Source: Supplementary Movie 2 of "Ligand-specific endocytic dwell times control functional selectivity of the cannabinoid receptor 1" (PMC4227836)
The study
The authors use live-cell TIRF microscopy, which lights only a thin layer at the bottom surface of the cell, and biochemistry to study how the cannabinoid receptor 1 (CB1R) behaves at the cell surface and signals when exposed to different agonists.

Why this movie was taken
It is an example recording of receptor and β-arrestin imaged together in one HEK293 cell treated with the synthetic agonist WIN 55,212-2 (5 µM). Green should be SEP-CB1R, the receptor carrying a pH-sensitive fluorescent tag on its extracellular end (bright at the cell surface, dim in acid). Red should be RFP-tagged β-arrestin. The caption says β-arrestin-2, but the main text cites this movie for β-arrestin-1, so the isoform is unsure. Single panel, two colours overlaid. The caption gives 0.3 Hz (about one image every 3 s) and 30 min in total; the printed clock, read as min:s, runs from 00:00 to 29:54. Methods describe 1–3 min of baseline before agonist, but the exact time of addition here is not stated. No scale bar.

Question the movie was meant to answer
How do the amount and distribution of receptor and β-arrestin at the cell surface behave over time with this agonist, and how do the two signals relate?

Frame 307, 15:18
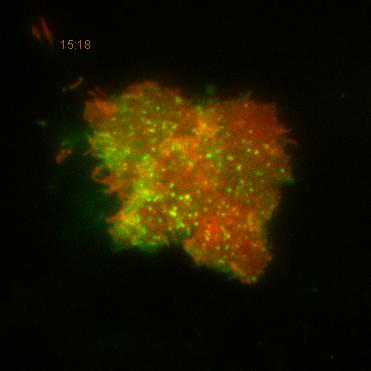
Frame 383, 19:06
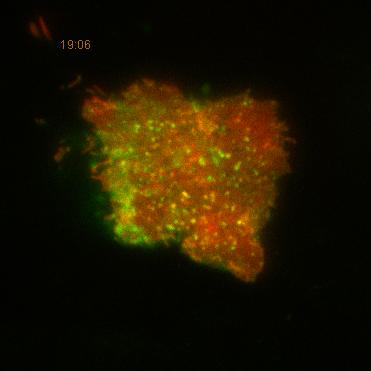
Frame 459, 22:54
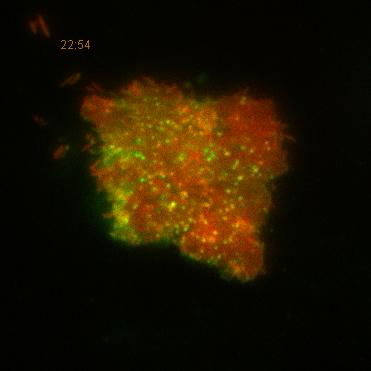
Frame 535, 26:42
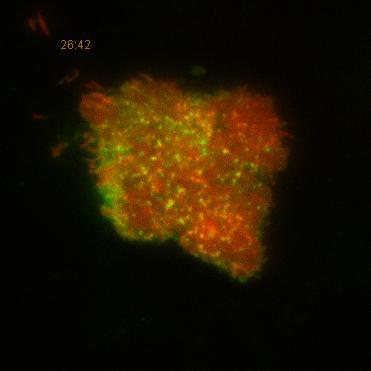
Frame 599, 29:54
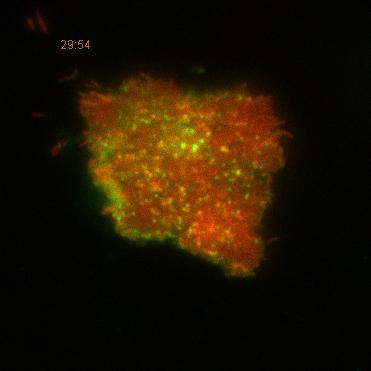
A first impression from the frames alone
A zone that repeatedly makes bright CB1R clusters with little β-arrestin, while another site in the same cell stays arrestin-rich. From about 15:18, bright CB1R structures with little arrestin recur in roughly the same zone. They include a compact spot at 16:12-18:45, another spot and a ring at 21:21-22:54, an irregular patch near 24:00-24:45, and a new group at 28:09-29:54. The lower-centre site carries both signals for most of this time. The notes suggest that arrestin builds up with cluster age. This zone points instead to place: it has been used for about 14 min and its clusters still look arrestin-poor. It could be a patch where receptor is delivered by recycling, where GRK phosphorylation is low, or where coats capture receptor without arrestin. Individual clusters there turn over, so age is not excluded.

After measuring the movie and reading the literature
Receptor spots low in arrestin share one zone
In one cell treated with a cannabinoid drug, a small zone near the cell centre holds bright receptor spots with very little arrestin for over 15 minutes, while most other spots carry both; these low-arrestin spots amount to only a handful of wider, wandering objects, so they may be a different kind of structure rather than ordinary coated pits.

The tests that would identify these structures (clathrin, Rab markers, an acid pulse on this cell, GRK inhibition, other cells) cannot be run here; what follows is one cell.

CB1R, once activated, normally gathers into small coated pits together with β-arrestin, and the source paper reports that both stay and leave together. Most spots in this cell follow that rule. One zone right of the cell centre does not. From roughly 10-12 min to the end, 9 of its 14 bright tracks have a red-to-green contrast below 0.2, against 0 of 10 in the lower-centre group and 23 of 180 elsewhere. The zone stays within a few pixels after drift correction. Registration, background slope, illumination and colour compression do not explain it. It is less exceptional than it looks, however: the 14 tracks join into 7 objects, 3 of 200 comparison discs are as low, and a search for the lowest patch is not significant.

Age is unlikely to be the reason. Spots in the zone are arrestin-poor from birth onward, one for about eight minutes, and maps made from separate tracks in separate time windows resemble each other. Position memory is also weakly present outside the zone. The first reader's move from age to place is supported.

Place is not the full answer. The zone's spots are wider and wander about three times as much by squared displacement as arrestin-rich spots. With the zone removed, arrestin-poor spots elsewhere still move more than rich ones, though the relation is weak. Stationary neighbours gain arrestin. After matching for width, mobility, brightness and lifetime the zone's deficit roughly halves, but 0.18 remains. The likeliest reading, at about one in two, is a second kind of receptor structure under the cell centre. Its identity is inferred; no sudden insertions were seen, and acid quenching in another cell argues against deep endosomes.

No passage read or figure viewed in the paper reports such a zone. Its scoring leaves out moving or merging events, so its near-perfect receptor-arrestin match does not cover these objects. The nearest paper opened describes persistent, larger receptor spots without clathrin in neurons. What remains new is the arrestin measurement and the recurrence at one place, in one cell; the other movie cannot test it.

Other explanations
1. Cluster age. Against: R/G in A is flat with age (0.16 at 0-5 frames, about 0.11 at 40-200 frames); one track stays at 0.09 for 163 frames, about 8 min; age-adjusted late maps still correlate, r=0.43-0.58. But the oldest bins hold only 3-4 tracks. Probability 0.03.

2. A true membrane domain where ordinary pits hold CB1R with little arrestin (low GRK, or arrestin released). For: stable centroid, residual position effect, position memory outside A. Against: spots are wider and more mobile; arrestin-positive clusters lie inside and beside the zone; only 7 objects. GRK and coats not tested. Probability 0.17.

3. Green-only process of a neighbour without RFP-arrestin, or a membrane fold. For: stable receptor line with transient arrestin, green-only haze at the left edge, a red-background step beside the zone. Against: about 60 px inside the edge; red background not low, 145-153. Probability 0.15.

4. Optics, registration, codec, bleaching. Against: 0 px offset, plane-fit background gives the same result, no correlation with red background (r=0.002), coarse bands agree; green fading would raise R/G. Probability 0.05.

5. Chance pick of the lowest patch. For: permutation p=0.07-0.09, 3 of 200 discs as low, only 7 objects. Against: separate time windows repeat the map (late pairs p<0.005). Probability 0.1.

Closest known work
Nearest opened: PMC4217495 (selected passages). In neurons, persistent SEP-receptor exocytic events stay clustered without clathrin and look bigger and more diffuse than endocytic spots. Same: larger bright receptor spots lacking endocytic machinery. Differs: neurons, other receptors, no arrestin test in the passages read. Left as new: CB1R in HEK293 under WIN, arrestin measured per spot, recurrence at one place in one cell.

PMC12190482 (opened, selected passages): AT1R sorted to an AP2-positive surface compartment for resensitization, with weaker β-arrestin-1 binding. Differs: AT1R, no fixed zone in the passages read.

PMC9681205 (opened, selected passages): β2AR and arrestin-2 co-cluster in coated pits, the normal case.

Abstracts only: PMC5511353 and PMC2731173 (clathrin plaques vs pits); PMC4720441 (FPR in perinuclear recycling endosomes).

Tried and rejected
Rejected as causes: drift, misregistration, saturation, duplicate frames, codec colour loss, red illumination, sloping background, cluster age. Looked for and not found: step-like insertion at 3 s. The time-shuffled red control gives -0.07 in A but 0.40 in B, because B's clusters are stationary; it is a fair null only for A. A scan for the lowest disc was not significant, p=0.07-0.09. A first tracking run returned nothing and was replaced by a check.

